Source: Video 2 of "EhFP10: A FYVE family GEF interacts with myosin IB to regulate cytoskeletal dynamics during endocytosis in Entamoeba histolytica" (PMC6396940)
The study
The authors look for proteins that bind the SH3 domain of myosin IB, the only unconventional myosin of this human gut parasite, and study one candidate, EhFP10, a Rho guanine nucleotide exchange factor with a FYVE domain (a domain type known to bind the membrane lipid PI3P). They use binding assays, a crystal structure, actin assays and imaging of cells.

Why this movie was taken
It is part of the live localisation work, here with red blood cells given as prey. Living trophozoites express EhFP10 tagged with GFP at its N-terminus (green). Red blood cells are labelled red (the text says a lipophilic membrane dye; the methods name another dye). Single view, confocal microscope, 37 °C, one image every 0.5 s; the printed clock runs from 0 to 11 s. Scale bar 10 µm. The text cites the S2 and S3 movies the other way round from the captions, but the red blood cells in the frames fit this caption.

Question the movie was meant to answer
Where is GFP-EhFP10 in the amoeba while it meets and takes up red blood cells, and does this change over time?

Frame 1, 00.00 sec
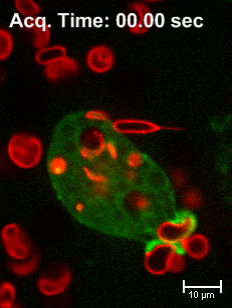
This *Entamoeba histolytica* trophozoite is feeding on red blood cells. Prey contact normally triggers actin assembly beneath the amoeba's membrane, raising a cup whose rim must extend around the prey and close to form a phagosome. Rho-family GTPases, switched on by exchange factors such as EhFP10, help control that actin, and myosin IB probably helps shape the membrane. EhFP10 could act at the cup through its link to myosin IB, or on PI3P-bearing membranes through its FYVE domain; the movie tests where and when it gathers.

The cell is already in mid-meal. Dye-labelled spheres, crescents and fragments lie in its cytoplasm, some inside dark vacuoles, suggesting earlier ingestion and breakdown. GFP-EhFP10 forms a dim cytosolic pool but is strongly concentrated at one end of the cell, where it caps the far side of one indented red cell and forms a cradle with short arms against a second. These look like phagocytic cups at different stages, though one optical plane cannot show whether the first is sealed. Recruitment is local: a red cell drawn into a thin tail touches the other half of the amoeba with no comparable GFP accumulation, and the internal compartments lack a bright GFP rim.

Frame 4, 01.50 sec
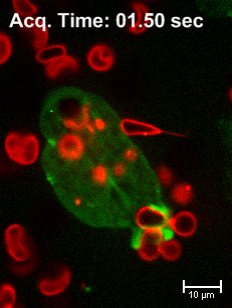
The amoeba crawls while still eating, with its phagocytic cups at the trailing end. Its opposite end bulges forward about 6 µm in 1.5 s and the cupped red cells are towed along, while unattached red cells hardly move, so the prey is firmly held. The smooth front shows no GFP-EhFP10 enrichment, which argues against recruitment to every protrusion; it may advance by pressure-driven flow of cytoplasm.

The two cups change differently. On the second red cell, the GFP-rich arms reach further along both sides and the prey narrows between them, as expected if an actin-rich rim is advancing and squeezing. On the first, the far cap shrinks to one shoulder and the prey loses its indented lobe. That could mean EhFP10 is leaving a nearly finished cup, or the cup is turning out of the optical plane. The tailed red cell stays almost still while the amoeba's flank crawls past it without GFP gathering, so contact alone has not recruited EhFP10 there.

Away from the cups, a GFP streak about 6 µm long, over twice as bright as the cytosol, appears deep in the cytoplasm at 1.5 s, and a patch brightens at a crease behind the bulging front. The streak may be a membrane fold or compartment crossing the plane, so EhFP10 is not wholly confined to feeding sites.

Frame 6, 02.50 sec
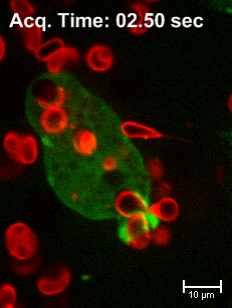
The amoeba hauls both red cells toward its body while EhFP10 concentrates where prey still has to be enclosed. On the first red cell, the GFP-EhFP10 shoulder thins to a band along one flank. The prey's inner end rounds into the cytoplasm without a bright GFP rim, and its outer end tapers toward the bright neck. Steady thinning favours EhFP10 leaving the inner cup first, though tilt remains possible. A spherical red cell outside has pointed its own tip at this prey since the start, and the tip now meets the bright neck, so it may be the other half of one red cell being squeezed through a narrow mouth. Around the second red cell, thick GFP arms persist and its outer end still protrudes, so this cup looks open.

The front advances about 4 µm, while ingested compartments travel roughly twice as far, consistent with cytoplasm streaming forward under pressure from a contracting rear. The front now reaches another red cell without gathering EhFP10, so brief contact alone does not visibly recruit it.

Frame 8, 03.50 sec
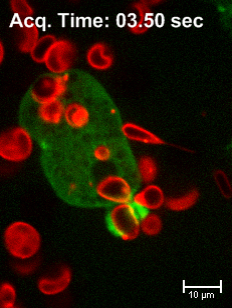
The amoeba draws the first red cell deeper while GFP-EhFP10 retreats to the last narrow connection. The signal along the prey's flank fades over this second, leaving only a short bright neck at its outer end, where the tapered tip becomes blunter. The outside sphere still points at this neck and is towed along, lagging slightly behind its inner partner. This fits a rim constricting around one red cell and perhaps pinching it in two, but sealing is not shown. Progressive loss from inner to outer side strengthens the idea that EhFP10 leaves as enclosure nears completion.

The second cup keeps a GFP arm on one side and a thick wedge on the other; its outer end remains bare, so it is probably still open.

The rear retracts about 4 µm while the front gains only 2, so the cell shortens, and one prey-filled vacuole streams 7 µm forward. A small GFP patch persists at the flank's crease. It first brightened when the nearest red cell was only 1–2 µm away, so a brief touch outside this plane cannot be excluded; its place in the fold suggests a response to bending or local cortex instead. Either way, it builds no cup.

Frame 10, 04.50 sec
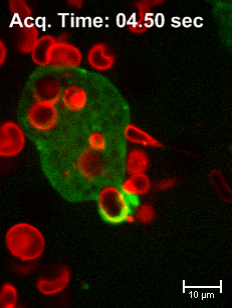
The amoeba appears to finish its first meal and close over the second. At 4 s the first red cell's tip still reaches the bright neck; by 4.5 s it has parted and keeps no GFP-EhFP10 rim. Over the whole second it moves about 8 µm inward while the rear retracts only about 2–3. It now overlies a GFP-free disc about 6 µm wide that was already visible near the rear, probably the nucleus, and its dimming fits passing above or below that disc, out of the optical plane. Its pointed partner stays outside at the neck. This supports sealing and EhFP10 release from the new phagosome, and fits one red cell pinched in two, although two neighbouring cells remain possible. Another amoebic Rho exchange factor, EhGEF, likewise stays at red-cell cups until closure and is absent from phagosomes [PMC8648123].

On the second red cell, GFP-EhFP10 spreads from the arms across the formerly bare outer end into a continuous crescent, while the side facing the cytoplasm stays nearly free of it. A small lobe of prey is left outside, as though an actin-driven rim had cut across it. Closure is likely but not proven in one plane. The GFP wedge persists beside the outside sphere.

The front barely advances but flattens a red cell against itself with only small GFP spots, so firm contact alone still builds no cup.

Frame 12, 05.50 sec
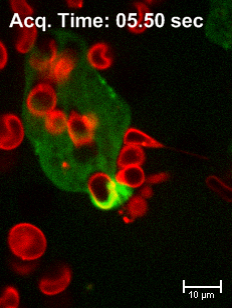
The amoeba cuts its second red cell free while driving a burst of movement at its opposite end. The prey lobe left outside the GFP-EhFP10 crescent shrinks and breaks into small pieces as the rear retracts about 4 µm and carries the enclosed part away. The pieces trail after the rear rather than staying where they formed, as does the separate red-cell sphere that has sat beside this prey since the start, so some are probably still tethered. This strengthens the case for closure by cutting prey in two, though one plane cannot prove sealing. GFP-EhFP10 still lines the outer end and joins the bright wedge, so its loss does not immediately follow the cut. The first meal's pointed partner stays at that wedge.

The front advances about 9 µm, mostly in the second half-second. Two prey vacuoles stream in with it, while the red cells that blocked it leave the optical plane, probably displaced or overrun. The new front lacks GFP-EhFP10; small spots remain along the flank. This again fits pressure-driven flow. An angular prey body without a GFP rim emerges into focus just ahead of the dark disc; it is probably the first meal, having slid past the likely nucleus, which supports the earlier reading that it had dimmed by leaving the plane.

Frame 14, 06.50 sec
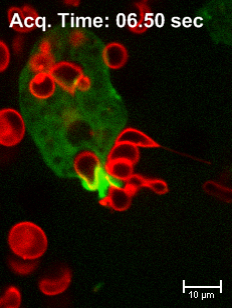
The amoeba draws its second red cell inward, repeating the sequence it used on the first. The prey's inner end rounds up in the cytoplasm and loses its GFP-EhFP10 edge, while its outer end stretches into a taper sheathed by GFP. EhFP10 again withdraws toward the narrowing neck, which strengthens the link with closure, although this prey has not yet left it. The wedge narrows into strands reaching toward the prey outside.

The neighbouring sphere follows the rear by about 5 µm, so it is firmly tethered, and small prey pieces remain beside it. Next to them another red cell, seen as a tube, becomes beaded, perhaps stretched red-cell membrane pearling under tension.

The front now widens more than it advances, yet the first meal streams about 14 µm forward, as expected if rear contraction drives cytoplasm forward. Flank GFP gathers at an inward bend, possibly marking local cortical contraction. One faint spot beside the first meal is too little to claim phagosome recruitment.

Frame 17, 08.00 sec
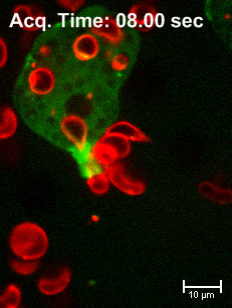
The amoeba carries its second red cell forward with the retracting rear, and EhFP10 stays with the neck. The prey moves about 9 µm across the field, but the rear zone moves nearly 8, so it gains only 2–3 µm on the nucleus-like disc: most of this is crawling, not release into the cell. The prey becomes a teardrop as its GFP-coated sides empty; by the end only its tip touches the bright zone. It has not visibly detached, so this stops just short of the first meal's release, but EhFP10 again leaves from inside to outside.

The GFP wedge and strands gather into one stalk at the retracting rear. Prey membrane overlaps GFP at the stalk's outer end, probably held or drawn in for another bite. The outside sphere follows about 7 µm, supporting a tether, while one small fragment stays behind. The tailed red cell, which the flank had been passing, is now towed with this cluster. The beaded tube now looks like a smooth sausage, so pearling was either temporary or an effect of focus.

The front swings sideways without GFP enrichment, and prey vacuoles stream fast enough to smear. The flank's GFP fades while its indentation deepens, which weakens my suggestion that GFP there marked local contraction.

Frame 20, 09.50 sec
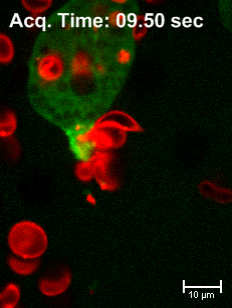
The amoeba apparently completes its second bite, and EhFP10 again stays at the neck rather than riding inward with the meal. The teardrop's tip first draws into a fine thread within the GFP-EhFP10 zone. Over the next half second the thread is gone, and the prey jumps about 5 µm into the cytoplasm as a blurred body with no bright GFP rim, much as the first meal did. By 9.5 s a blurred prey body overlaps the front edge of the nucleus-like disc, about 11 µm farther on; it may be this meal slipping past as the first did, but the leap is too long to be sure. Focus limits the rim reading, but the repeat supports EhFP10 acting at closure rather than on the new phagosome.

A small prey bead remains at the neck close to where the thread ended, so it is perhaps the severed tip, though a separate nibble is possible. GFP-EhFP10 persists along the stalk, where a tongue of membrane from the prey outside, apparently the first meal's old partner, points inward. GFP already flanks this tongue on both sides, so a third bite seems to be starting. The rear retracts about 4 µm with prey still attached, while the front leaves the field.

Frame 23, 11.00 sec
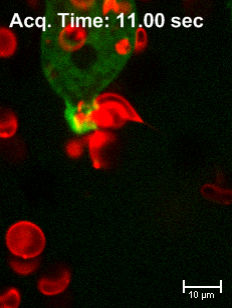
The amoeba builds a third bite on the prey still held at its rear, and the EhFP10 already there rearranges around it. The GFP-EhFP10 stalk shortens and broadens into an angled cradle around the inward tongue of prey, which widens, and a weaker GFP patch marks the opposite shoulder. This fits a new cup with two arms. The bead at the neck lengthens into a short rod angled toward the tongue; it may be a severed tip being deformed in the closing space, or prey membrane being drawn in. No cut is visible before the movie ends.

The stalk's outer end retracts about 7 µm and the attached prey is towed 4–6 µm. One vacuole moves about 10 µm without a bright GFP rim, but the nucleus-like disc moves almost 7, so much of this is the whole cell crawling. A blurred body in mid-cell sharpens briefly into a rimless oval and moves on; it may be the second meal. The dark, GFP-free disc behind it has kept its size and emptiness since about 2 s while meals slid past, so it is probably the nucleus, though an empty vacuole is not excluded.

Overall, EhFP10 gathers transiently at cups and closing necks, then stays behind. Whether it drives closure needs experiments beyond localisation.

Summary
The amoeba crawls while eating from its rear. Prey contact normally triggers an actin-rich cup that advances around the prey and closes; actin and membrane are unlabelled here. At 0 s GFP-EhFP10 is already concentrated at two cups on red blood cells, above a dim cytosolic pool. Between 1.5 and 3.5 s it drains from the first prey's inner side to a neck at the outer end. By 4.5 s that meal has parted without a bright rim and slides past a dark disc, probably the nucleus, leaving a pointed partner outside. GFP then covers the second prey's outer end as a crescent (4.5–5.5 s), withdraws along a teardrop (6.5–8 s) and remains at the neck when this meal apparently detaches between 8.5 and 9 s. By 9.5 s GFP flanks a tongue of prey outside, and by 11 s it forms an angled cradle around it, probably a third bite. Meanwhile, the front advances in bursts without GFP enrichment and vacuoles stream forward, consistent with pressure from a contracting rear. Older prey vacuoles lack bright GFP rims.

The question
The movie answers partly. GFP-EhFP10 is cytosolic but strongly enriched at phagocytic cups (0–2.5 s), the closing outer end (4.5–5.5 s) and the neck (3.5 and 8 s). It changes within seconds: it leaves inner cup surfaces first, does not visibly accompany released meals (4.5 and 9 s), and rearranges around the next feeding site (9.5–11 s). Red cells touching elsewhere show no comparable recruitment; small flank patches and one brief internal streak (1.5 s) are the exceptions to a cup-only pattern. Another amoebic exchange factor, EhGEF, also stays at red-cell cups until closure and is absent from phagosomes [PMC8648123]. Both cups already exist at 0 s, so initial recruitment to them is unseen; the third site grows from GFP already present. One plane cannot prove sealing or exclude faint phagosome signal. This is one cell, without a GFP-only control, and localisation does not establish function.

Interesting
1. Prey appears to be cut: lobes remain outside at 4.5–5.5 s, and a thread seen at 8.5 s is gone at 9 s, leaving a bead. This suggests trogocytosis, which these amoebae can perform on live red cells [PMC6495370]. Moderately sure; neighbouring red cells could mimic it. Fast volumetric imaging of sparsely labelled prey would test it.

2. EhFP10 drains from inside to outside in both meals, perhaps because its binding sites disappear as the inner cup matures. In the paper's movies without red cells, by contrast, whole rings of EhFP10 persist on fluid-filled compartments for roughly 1–2.5 s. Large prey may therefore take long enough to enclose that the inner cup matures first. Fairly sure of the pattern, unsure of the cause. Image it with actin, myosin IB and PI3P reporters, and compare mutants lacking the FYVE domain or myosin IB binding.

3. All clear cups sit at the rear, while red cells flattened at the front (4.5 s) or held on the flank gather little GFP. The tailed red cell starts beside the leading half, is passed by the flank, and ends towed in the rear cluster (after about 6 s). Bound prey may thus be swept backward, as in surface-receptor capping toward the uropod, which needs myosin II [PMC3071361]; rear contraction might also help pull prey in. Low confidence, from one cell. Follow cells from first contact, present prey at front and rear, and inhibit myosin II.

